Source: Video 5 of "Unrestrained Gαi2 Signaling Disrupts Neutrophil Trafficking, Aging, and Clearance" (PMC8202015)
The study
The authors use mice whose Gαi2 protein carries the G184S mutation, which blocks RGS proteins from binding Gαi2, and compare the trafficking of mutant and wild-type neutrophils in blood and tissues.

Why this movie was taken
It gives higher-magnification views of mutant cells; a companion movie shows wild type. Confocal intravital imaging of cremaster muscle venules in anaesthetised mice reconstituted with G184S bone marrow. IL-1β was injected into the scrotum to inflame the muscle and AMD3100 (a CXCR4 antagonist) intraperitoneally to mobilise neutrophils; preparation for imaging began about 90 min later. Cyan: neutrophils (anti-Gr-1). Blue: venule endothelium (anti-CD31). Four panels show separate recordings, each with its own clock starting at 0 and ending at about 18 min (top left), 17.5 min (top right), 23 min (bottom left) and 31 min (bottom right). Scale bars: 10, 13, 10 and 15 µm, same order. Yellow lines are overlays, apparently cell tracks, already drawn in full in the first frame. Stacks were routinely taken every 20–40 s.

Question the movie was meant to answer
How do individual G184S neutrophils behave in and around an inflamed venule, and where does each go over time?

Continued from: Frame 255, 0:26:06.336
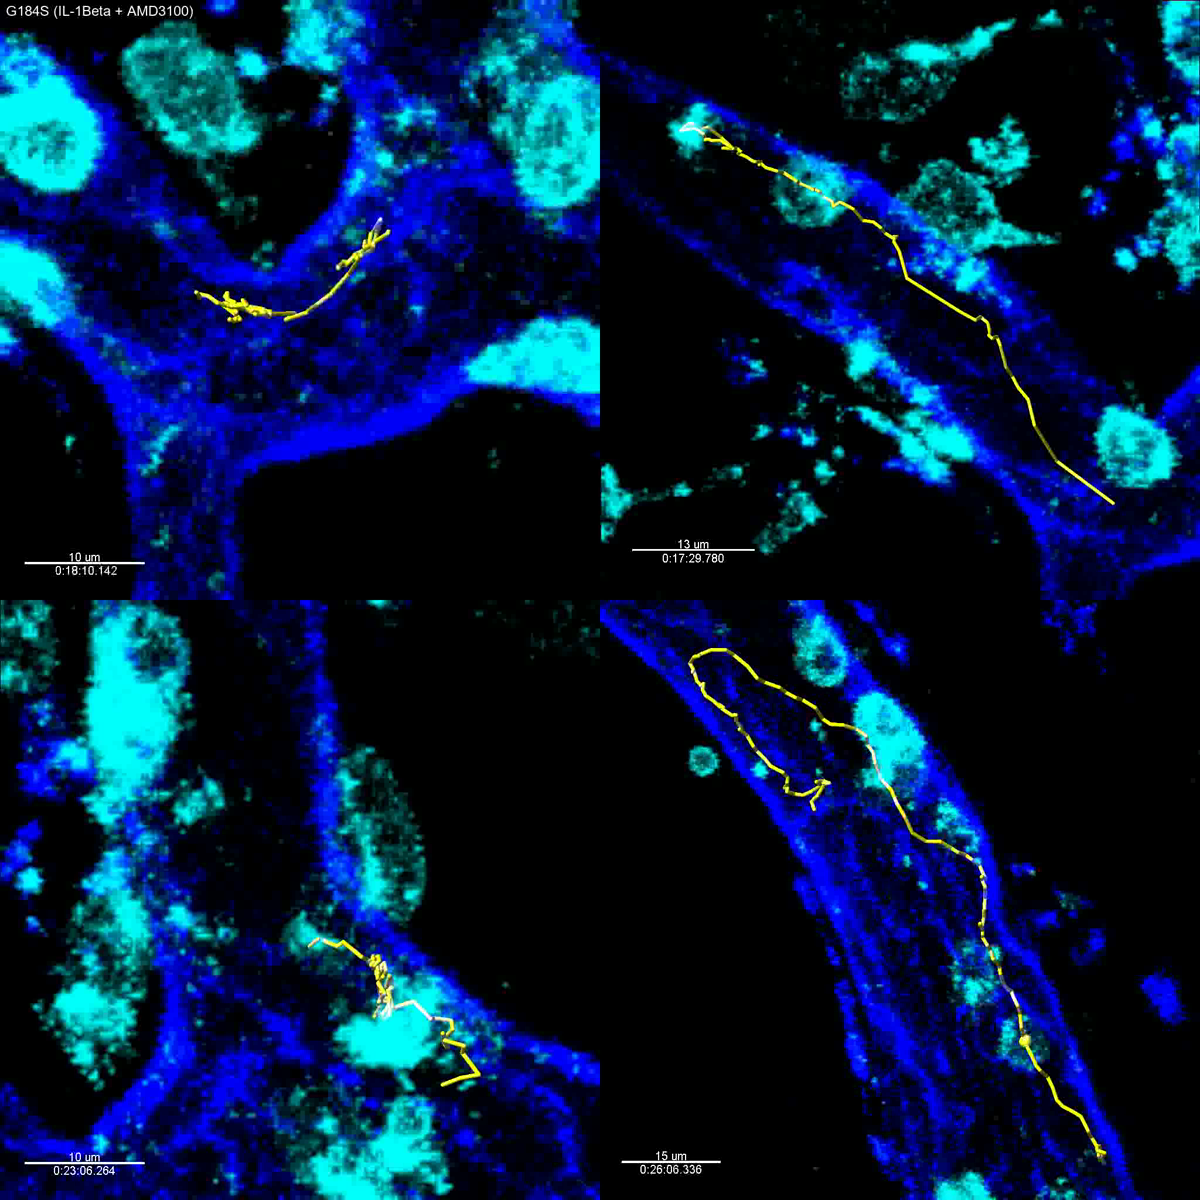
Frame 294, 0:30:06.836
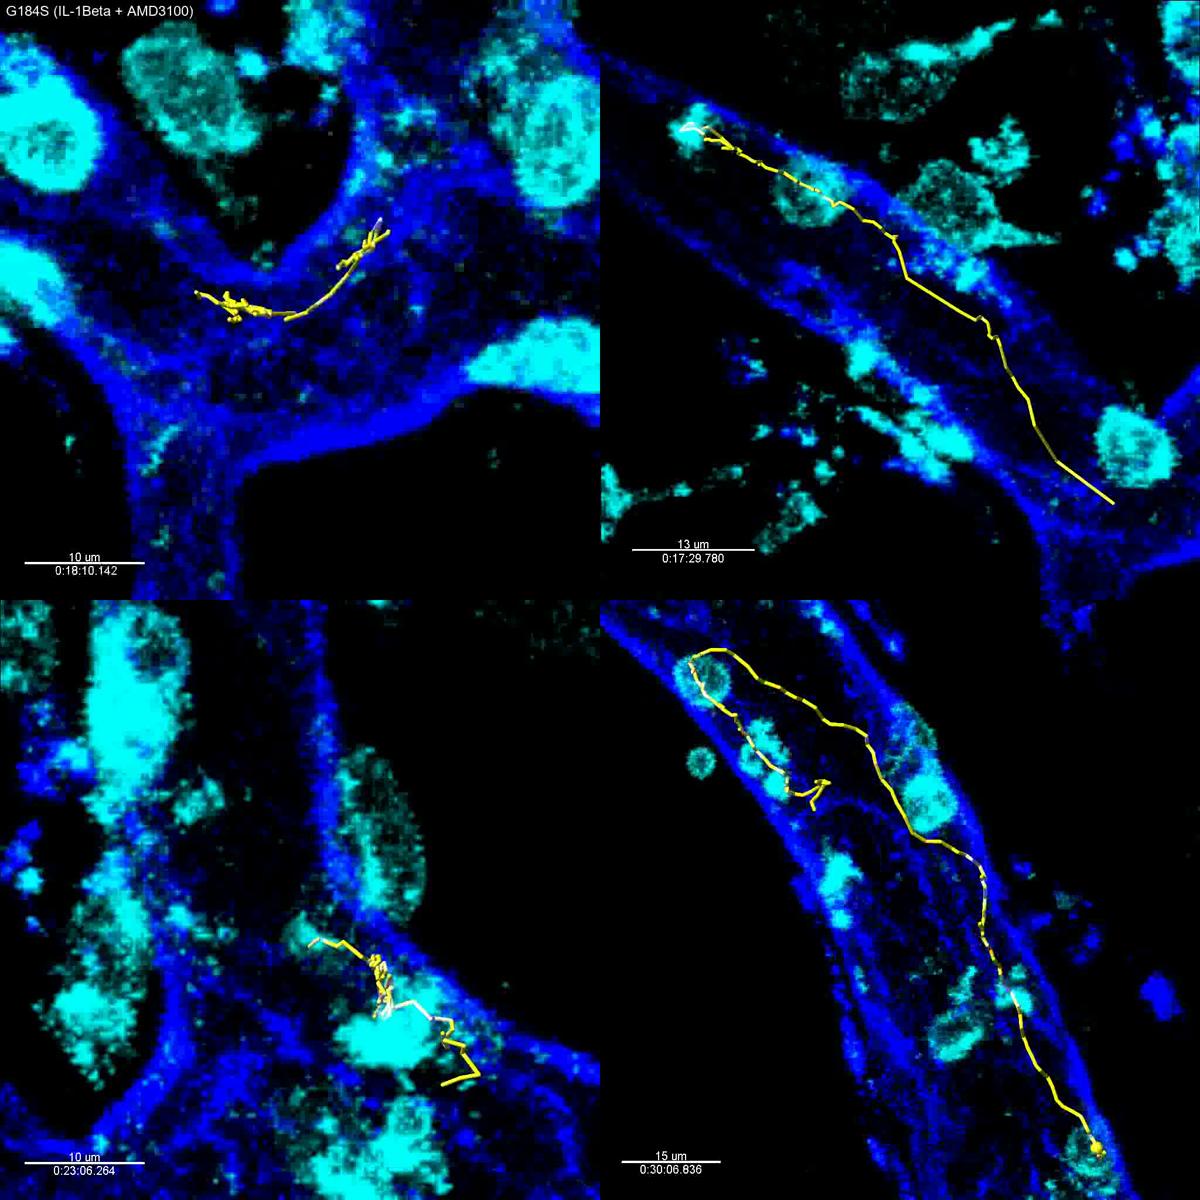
In the lower-right venule, the tracked mutant neutrophil has sustained its crawl, covering about 20 µm of endothelium in 4 min and slowing near the end of its track. It stays at the wall, so persistent locomotion has not led to visible exit.

At about 27:26 several rounded cells fill the lumen in a single stack, and most are gone by the next one, about 12 s later. Synchronous arrival suggests a brief lull in flow or a passing cluster, with few cells converting contact into stable adhesion. The wall that had cleared is repopulated: one cell holds at the track's bend for at least 80 s, while two irregular bodies glide past at roughly 10–17 µm/min.

The bright cell on the tracked cell's wall creeps about 10 µm more, then stops near 28:09. That uncovers a dim neighbour overlapping the CD31 edge for over 2 min, perhaps spread or beginning to cross, but depth overlap leaves this unresolved. A mid-lumen cell arrests from about 28:16, holds for roughly a minute and a half, then apparently flattens and shifts about 6 µm.

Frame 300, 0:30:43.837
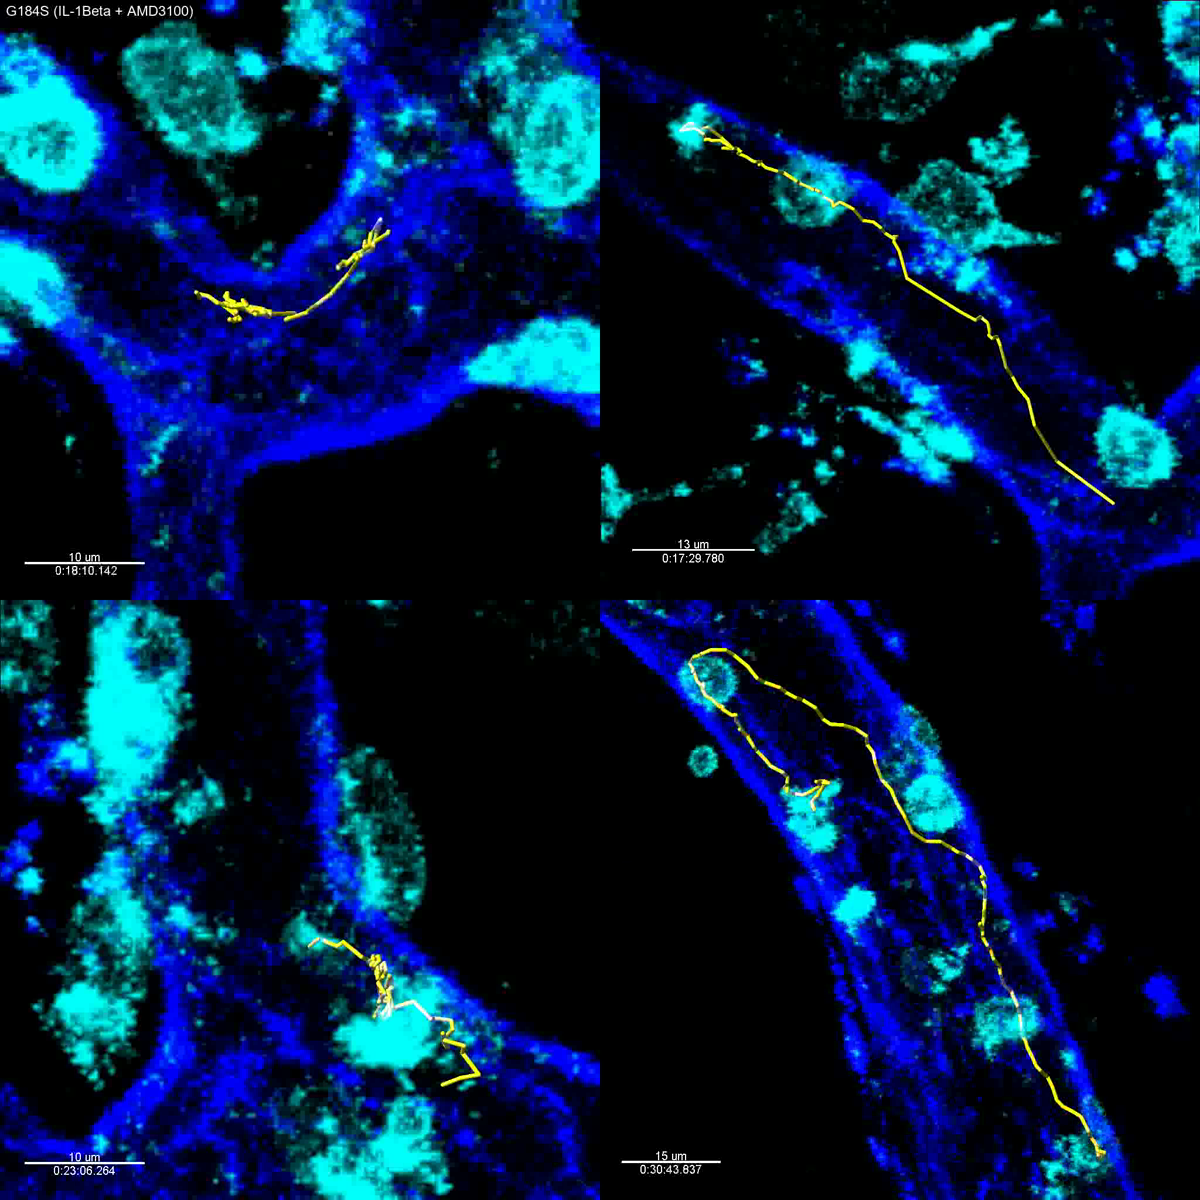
In the lower-right venule, the tracked mutant neutrophil ends its track still on the luminal side, advancing only about 1 µm along the endothelium. Its Gr-1 signal broadens toward the lumen, perhaps because adhesion is loosening or a neighbour overlaps it. Its long crawl has therefore led to no visible exit.

Nearby, the flattened mid-lumen cell reaches the wall by about 30:19, apparently joining a small Gr-1-positive body there. After a broad, diffuse Gr-1 signal at about 30:31–30:37, probably a passing cell smeared during acquisition, one compact body sits at the wall roughly 7 µm away. This fits a protrusion finding endothelium and pulling the cell across, though a swap of cells is possible.

On the opposite wall, the irregular bodies keep gliding the same way, but one covers about 13 µm while the other slows to 4 µm and compacts. The cell at the bend and the bright cell on the tracked wall hold. The dim wall neighbour remains unresolved, so adhesion is still set largely cell by cell.

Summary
In inflamed venules, CD31-marked endothelium captures Gr-1-labelled neutrophils; chemoattractant signals through Gαi2 normally drive integrin arrest, crawling and exit. G184S removes RGS braking of that signal, yet mutant cells showed arrest, crawling, probable exit and tissue migration, unevenly. From the start they occupied all four venules. Tracked cells alternated pauses with crawling, mostly at 2–10 µm/min, changing shape as adhesion was gripped and released, while other cells touched the wall for only seconds. By 2:34 a tissue cell was migrating at about 13 µm/min.

Emigration looked convincing at three places. At the branch point, one cell entered the tissue gap from about 8:07, drew out a thin tether and left the field after it freed near 10:30; a second body extended from the same site and parted from the wall near 17:05. Beside the upper-right venule, a neutrophil moved outward from 12:36, drew a long tether by 15:31 and appeared to release it after 16:04. At lower left, a body spanned the endothelium from about 20:35 and lay outside by 22:18. The lower-right tracked cell made a U-turn by 14:04 and was still on the luminal side at 30:43.

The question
The movie answers the question partly. It clearly shows mutant neutrophils arresting, crawling, pausing and migrating in tissue, and probably detaching. Fates differ: the lower-right tracked cell stays luminal throughout (0:00, 14:04, 18:17, 30:43); the upper-left and upper-right tracked cells probably detach near the ends of their recordings; and the lower-left one probably emigrates, though its marker ended first (22:12; final lower-left panel). Untracked cells probably emigrate at the branch point (9:33–10:59 and 17:22–18:17) and beside the upper-right venule (14:04–16:39). The crossings themselves are not resolved in depth, and cells are sometimes lost or swapped between stacks about 12 s apart. The movie alone cannot show what G184S changes: that needs wild-type comparison and counts.

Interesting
Rear release may limit exit, but variably. The first branch-point emigrant freed its tether in about a minute, the upper-right one took about 3.5 min, and the second branch-point body kept its base at the wall for over six minutes before breaking away within 25 s. Late uropod release is known in extravasating neutrophils without this mutation (PMC10431918), and a wild-type cell in the companion movie also trails its rear at the wall for a minute or two. It is therefore not in itself a mutant trait. CD31 signalling helps the uropod let go in that study, so the anti-CD31 label could conceivably matter. I am fairly confident of the tethers, not of their cause. Image membrane and LFA-1 reporters faster, in both genotypes, with and without ROCK inhibition, using a vessel label other than CD31.

The branch point may be a preferred exit site: two bodies entered the same gap from one crowded corner. Confidence is moderate, since one corner is a small sample. Map exits along many venules against endothelial junctions and pericyte gaps.

Adherent neutrophils may help capture others. Newcomers contacted the upper-right tracked cell near 11:25 and 14:39, and a cell then arrested just downstream. Confidence is low, since chance contact is common in crowded vessels. Compare arrest rates near and away from adherent cells, with and without blocking PSGL-1 or L-selectin.

Crawling direction is not set by flow alone. The lower-right tracked cell moved opposite to its neighbours, then turned and joined them. The reversal is clear; whether chemokine, flow sensing or wandering drove it is unknown. Measure flow with beads and map endothelial chemokine along the path.

